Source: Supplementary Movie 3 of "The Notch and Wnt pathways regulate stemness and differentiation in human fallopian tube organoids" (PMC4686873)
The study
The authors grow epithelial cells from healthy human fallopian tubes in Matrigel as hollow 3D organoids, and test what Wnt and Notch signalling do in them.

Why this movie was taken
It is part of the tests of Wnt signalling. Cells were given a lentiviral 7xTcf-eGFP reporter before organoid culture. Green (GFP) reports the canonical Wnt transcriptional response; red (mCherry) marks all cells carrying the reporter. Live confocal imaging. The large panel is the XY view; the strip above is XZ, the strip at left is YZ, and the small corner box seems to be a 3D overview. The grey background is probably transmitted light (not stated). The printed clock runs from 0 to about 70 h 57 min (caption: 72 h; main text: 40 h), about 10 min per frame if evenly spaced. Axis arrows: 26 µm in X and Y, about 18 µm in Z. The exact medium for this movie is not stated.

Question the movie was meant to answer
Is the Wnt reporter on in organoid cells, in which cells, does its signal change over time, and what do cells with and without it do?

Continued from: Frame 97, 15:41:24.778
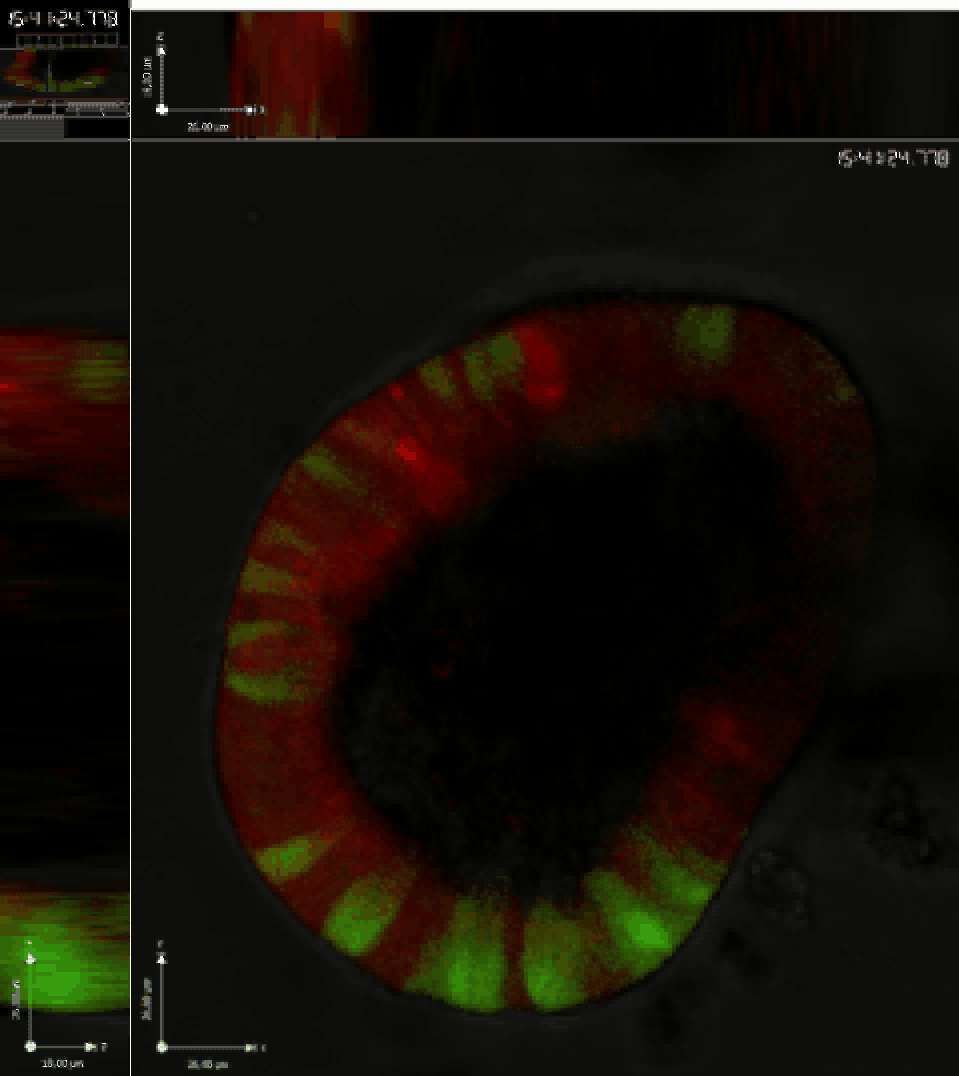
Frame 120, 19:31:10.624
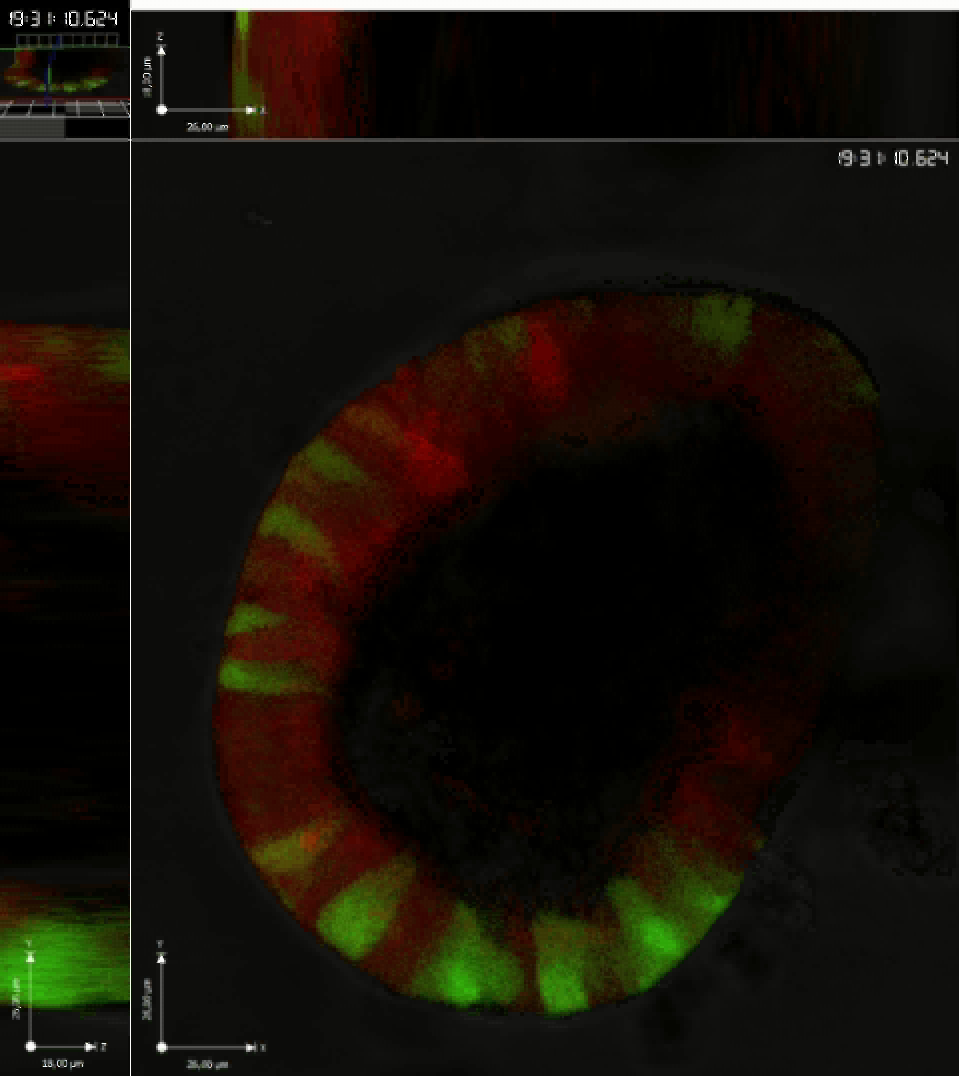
The Wnt response persists mosaically through almost four more hours, while individual cells change mainly in their visible profile. On the side wall, the two curved GFP profiles resolve into separate bars spanning much of the epithelium, with mCherry-positive tissue between them, and the wedges above sharpen. At the strong end, GFP-poor tissue widens beside one column. In the upper wall, the two cells beside the bright mCherry cell dim, while the one farther along persists. Such opposite changes fit columnar cells sliding or tilting through the optical plane better than coordinated Wnt activation or shutdown, although slow eGFP accumulation could add to the gains.

In the lowest side-wall wedge, a small mCherry-rich body appears about an hour in and remains toward the apical side as GFP dims. It may be part of an overlapping neighbour or an internal aggregate.

GFP-positive cells on several sides shift outward by a few micrometres, hinting at slight organoid expansion or a wider optical section. I see no clear division or cell loss.

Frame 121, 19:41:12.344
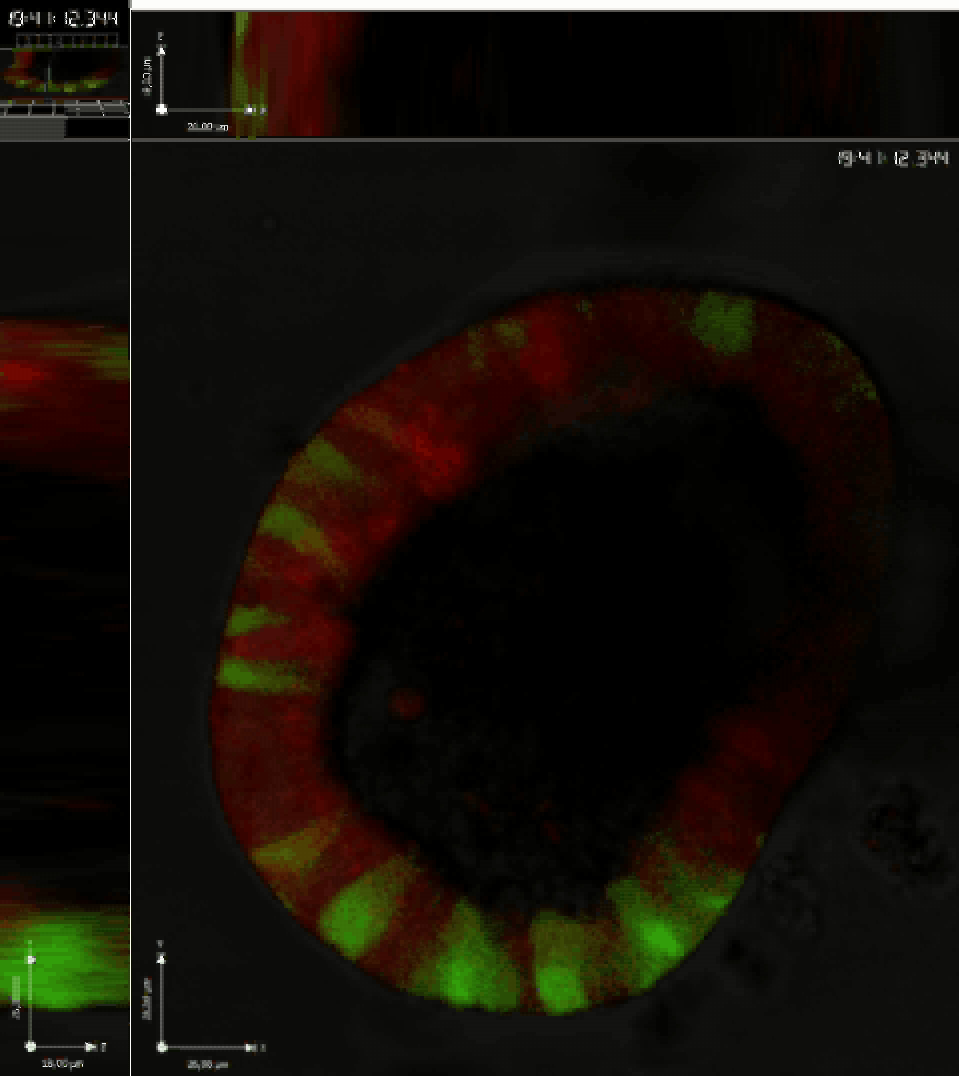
The Wnt response does not visibly change over these ten minutes: the side-wall bars, the lower wedges, the bright columns at the strong end and the cell farthest along the upper wall all keep their GFP, and their mCherry-positive neighbours remain GFP-poor. Most differences again look like a video refresh, which helps test my last note.

The small mCherry-rich body in the lowest side-wall wedge blurs into the wedge, whose apical part nevertheless stays richer in mCherry than the tissue around it. The refresh smooths fine detail, so this does not show that the body has gone. The two upper-wall cells beside the bright mCherry cell remain dim, so their fading was not just a compression artefact.

The refreshed basal outline also lies slightly farther out, most clearly along the weakly labelled wall, which supports slight expansion or a wider optical section.

A round mCherry-positive body about 10 µm across is now distinct in the lumen, where only a blurred patch was seen before. It is probably a shed cell or fragment, but I did not see it leave the wall.

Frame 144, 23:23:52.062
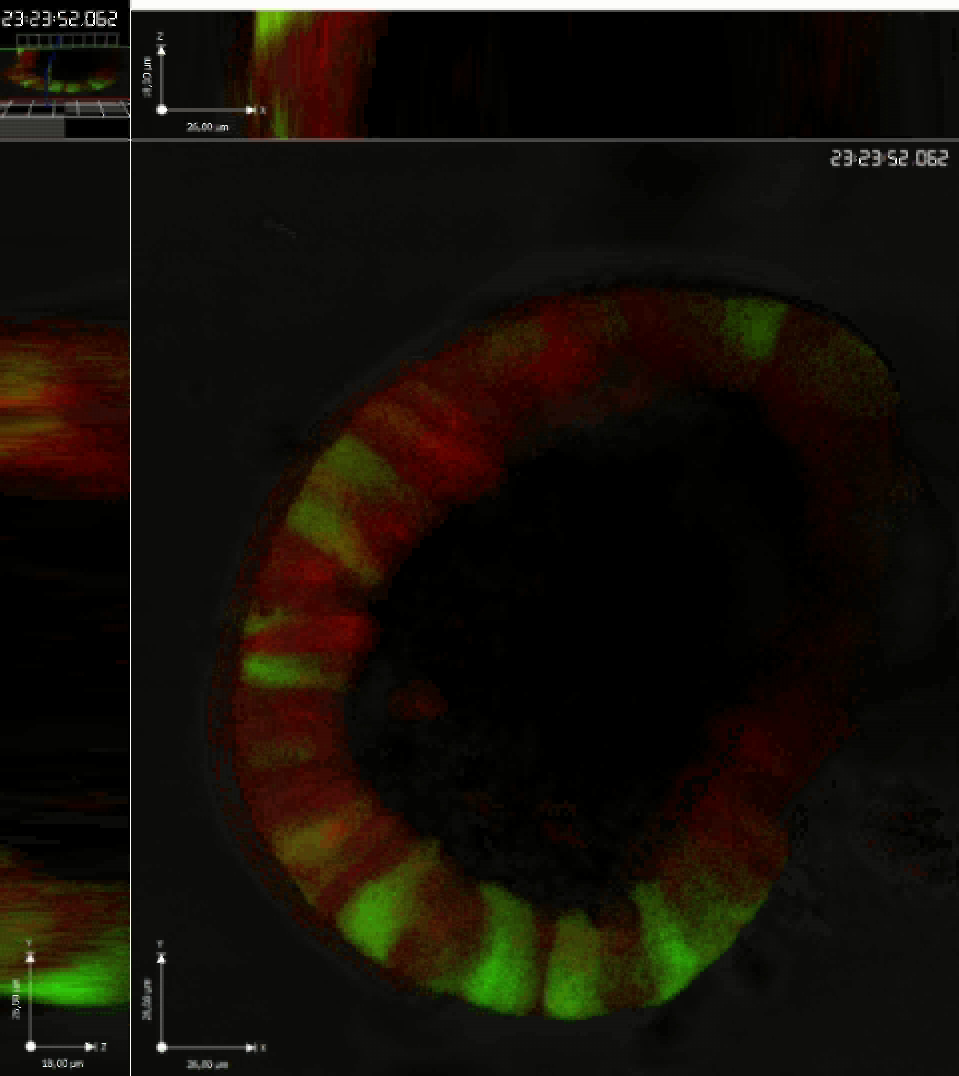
The Wnt response stays mosaic and largely with the same cells while the whole organoid drifts. GFP-positive cells in the side wall, upper wall and strong end all shift the same way by roughly 6–9 µm over nearly four hours, so this is transport rather than wall remodelling, and it offers no further support for expansion.

In the GFP-poor stretch below the side-wall bars, a faint GFP stripe emerges from about 21 h and persists. It lies between the same neighbours as the brightest wedge that faded at about 9–12 h, so it could be that responder returning to the optical plane. A cell beginning to accumulate eGFP through β-catenin/TCF transcription is the alternative. The two wedges above the bars broaden toward each other, whereas the upper bar shrinks to a basal sliver, which fits columnar cells tilting through the section. Weak GFP also fills more of the upper wall's far end.

The mCherry-rich body in the lowest wedge is distinct again within ten minutes, stays for the whole interval and moves with its cell, so it is probably a real apical structure such as an aggregate, or part of an overlapping neighbour. I see no clear division or cell loss.

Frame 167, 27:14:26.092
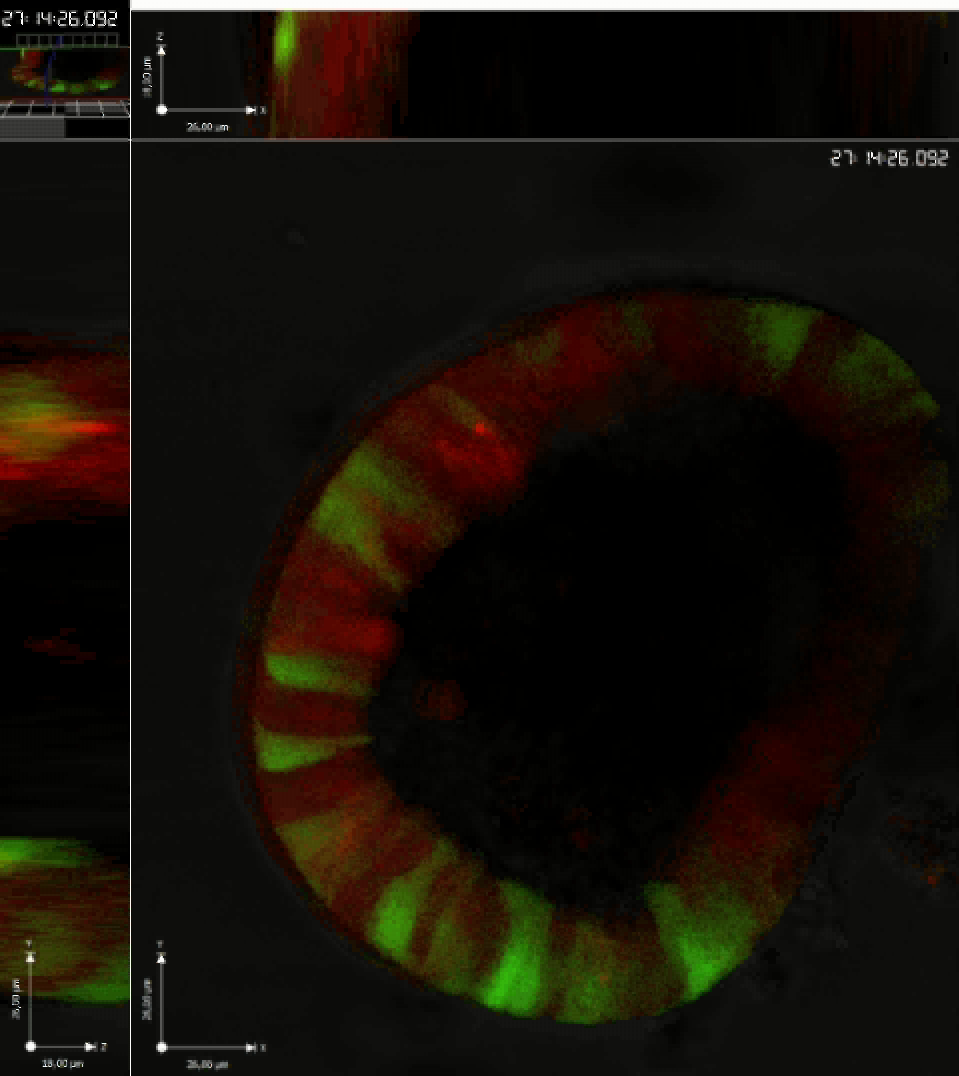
The Wnt response becomes prominent in one more side-wall cell. The faint GFP stripe below the bars brightens steadily over nearly four hours into a wedge with a broad basal end, and its thin tip reaches the lumen after about 26 h. It fills the place of the bright wedge that faded at about 9–12 h, and its profile grows from a mid-height stripe into a full column, so a responder sliding or tilting back into the optical plane is the simplest reading. Slow eGFP accumulation through β-catenin/TCF transcription remains possible.

The side wall as a whole gains about a fifth in GFP while its mCherry changes little. Opposite local changes occur within that gain. The upper bar's basal sliver curls around a small fluorescence-poor spot, perhaps a vacuole or part of another cell, before both fade. At the strong end, one bright column dims as its neighbour stays bright, while the low side-wall wedge resolves into a bright and a weak column separated by mCherry-positive tissue. These exchanges fit changing cell profiles; the net rise would also allow continuing eGFP production.

GFP also strengthens at the upper wall's far end and appears faintly beyond it. The whole organoid keeps drifting, and I see no clear division or cell loss.

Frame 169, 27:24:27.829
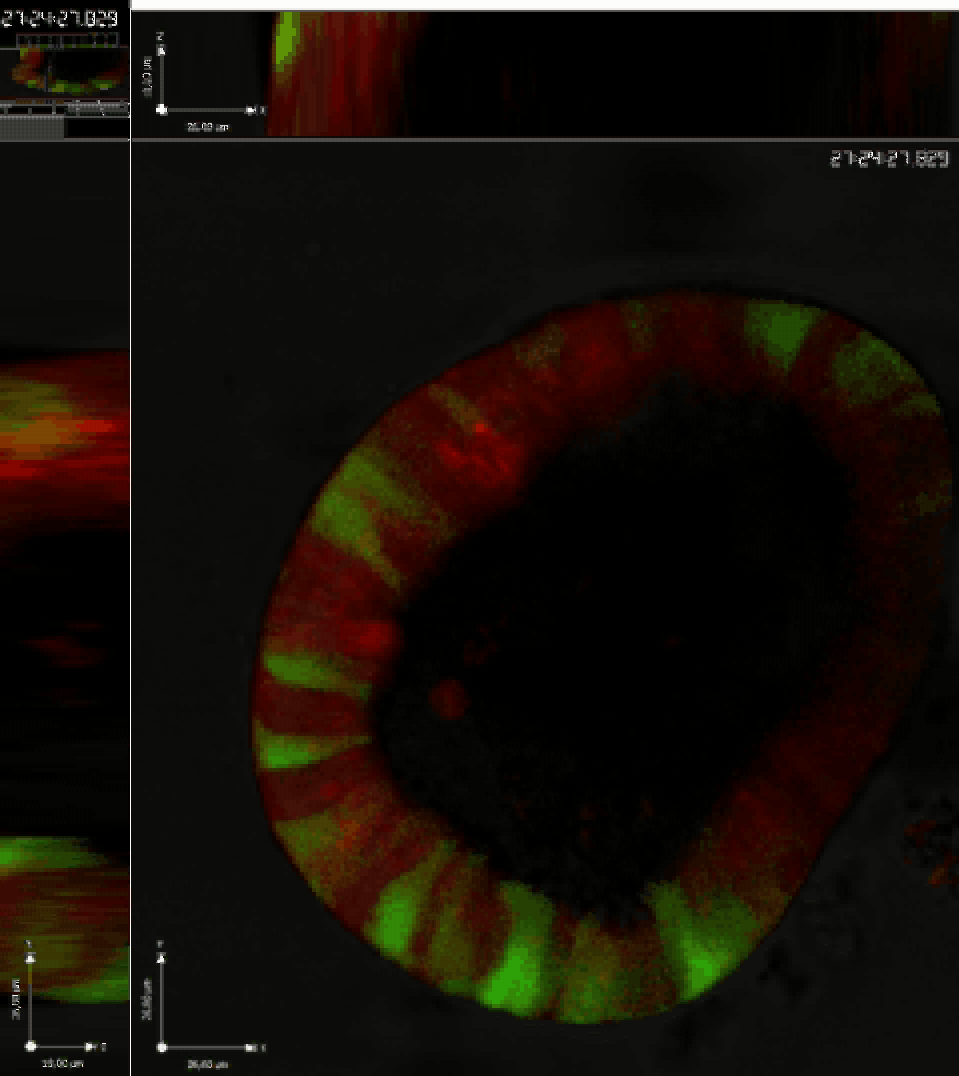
The Wnt response does not visibly change over these ten minutes, as expected for such a slow reporter. The new side-wall wedge keeps its broad basal end and thin tip at the lumen through what looks like another video refresh, so it is a real columnar profile. That does not settle whether the cell switched on its β-catenin/TCF response or moved into the optical plane. The faint GFP beyond the upper wall's far end shrinks to a dim trace, so it is weak evidence for another responder.

The transmitted basal outline again meets the fluorescent edge, and the faint mCherry rim outside the side wall vanishes, so that rim was a leftover and the organoid's drift was real.

Just above the nearest GFP-positive bar, a GFP-poor, mCherry-rich cell keeps a rounded apical bulge toward the lumen. It could be secretory blebbing, or rounding before division or shedding, but neither frame shows which. The round luminal body also persists, and I see no division or cell loss.

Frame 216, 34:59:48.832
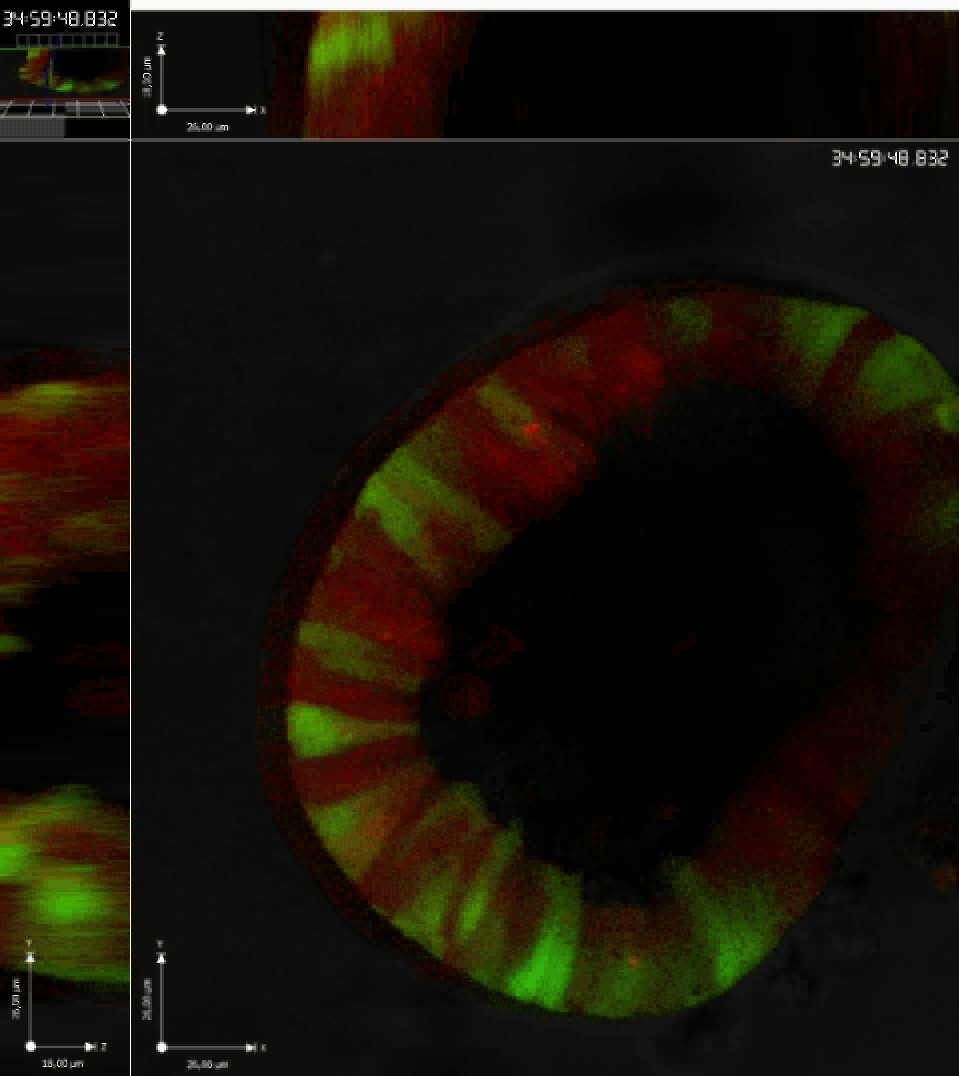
The Wnt reporter strengthens along the side wall, where mean GFP rises by about a fifth by 31 h while mCherry changes little, and more than half of the well-labelled wall now carries clear GFP between GFP-poor neighbours. Slow β-catenin/TCF-driven eGFP accumulation fits this net gain. The thin-tipped wedge stays bright and widens basally into a flask shape, the swollen part probably housing its nucleus, while the bar above it broadens and dims. In the upper wall, the stripe beside the once-bright mCherry cell and a patch farther along gain GFP over hours, and signal strengthens at two places beyond the far end.

Depth still matters for any one cell: the XZ view shows a bright responder in the side wall roughly 18 µm from the plane of the main view, which shows much weaker GFP there. Small tilts can therefore make single profiles gain or lose GFP.

These changes begin while the organoid is almost still; after about 31 h it drifts again, by roughly 8–10 µm, with GFP-positive and GFP-poor cells carried together. The side wall also looks thicker, about 41 to 47 µm, from taller cells or a more oblique section. The mCherry-rich apical bulge flattens gradually without visible division or shedding. The luminal bodies persist to at least 31 h.

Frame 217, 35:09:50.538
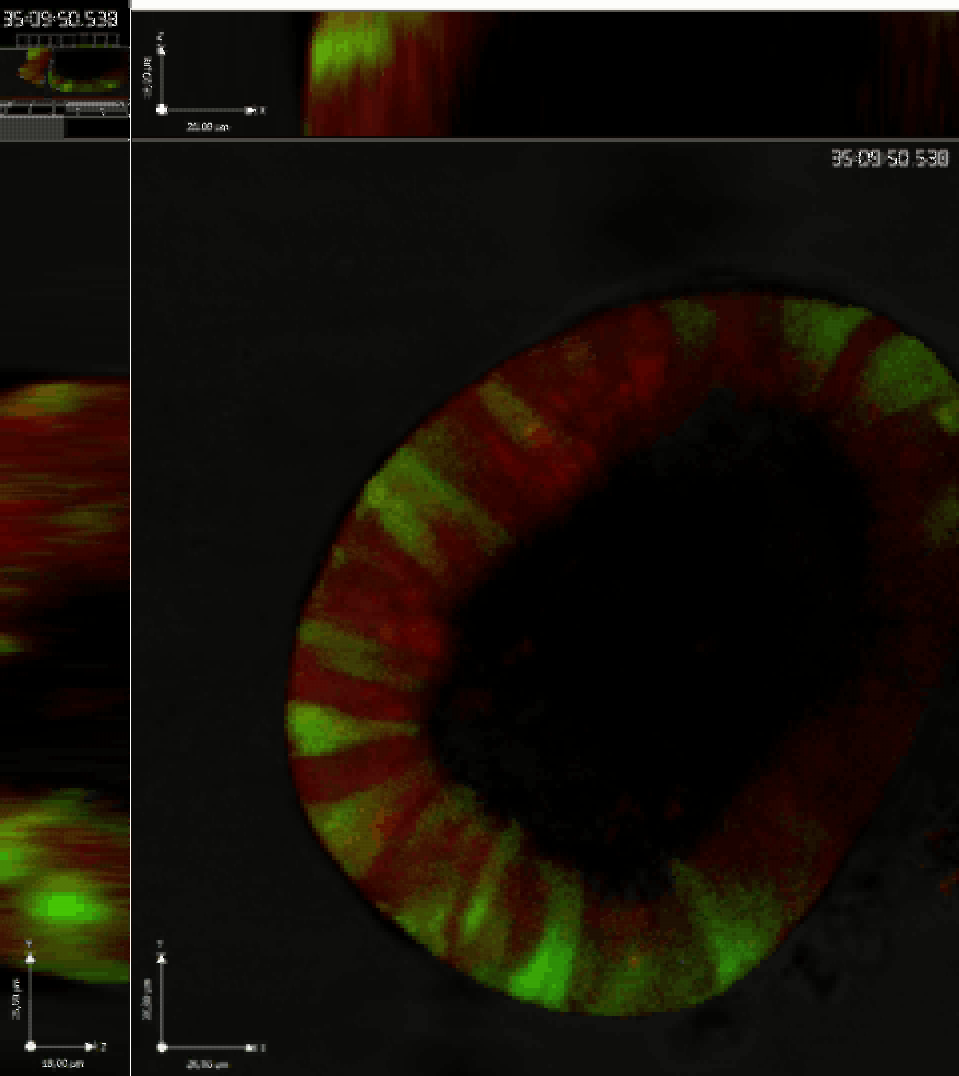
The Wnt response does not visibly change over these ten minutes, and another probable video refresh shows which of the earlier gains hold up. The flask-shaped side-wall cell keeps its swollen, GFP-rich basal part and thin apical tip, the dimmer bar above it persists, and mCherry-positive, GFP-poor cells still flank both. In the upper wall, the stripe and the patch farther along also remain, as do the two signals beyond the far end, though the second is weak. These are therefore real GFP profiles, but their survival still cannot separate new β-catenin/TCF transcription from responders entering the optical plane.

The transmitted basal outline now meets the fluorescent edge about 8 µm inside its old position, and the mCherry rim outside it vanishes, which supports the recent drift of the whole organoid. The round luminal bodies beside the side wall almost disappear at once. They were sharp at about 31 h, so they probably left the optical plane during the last four hours and lingered as video remnants; nothing shows that they burst or dispersed. I see no division or cell loss.

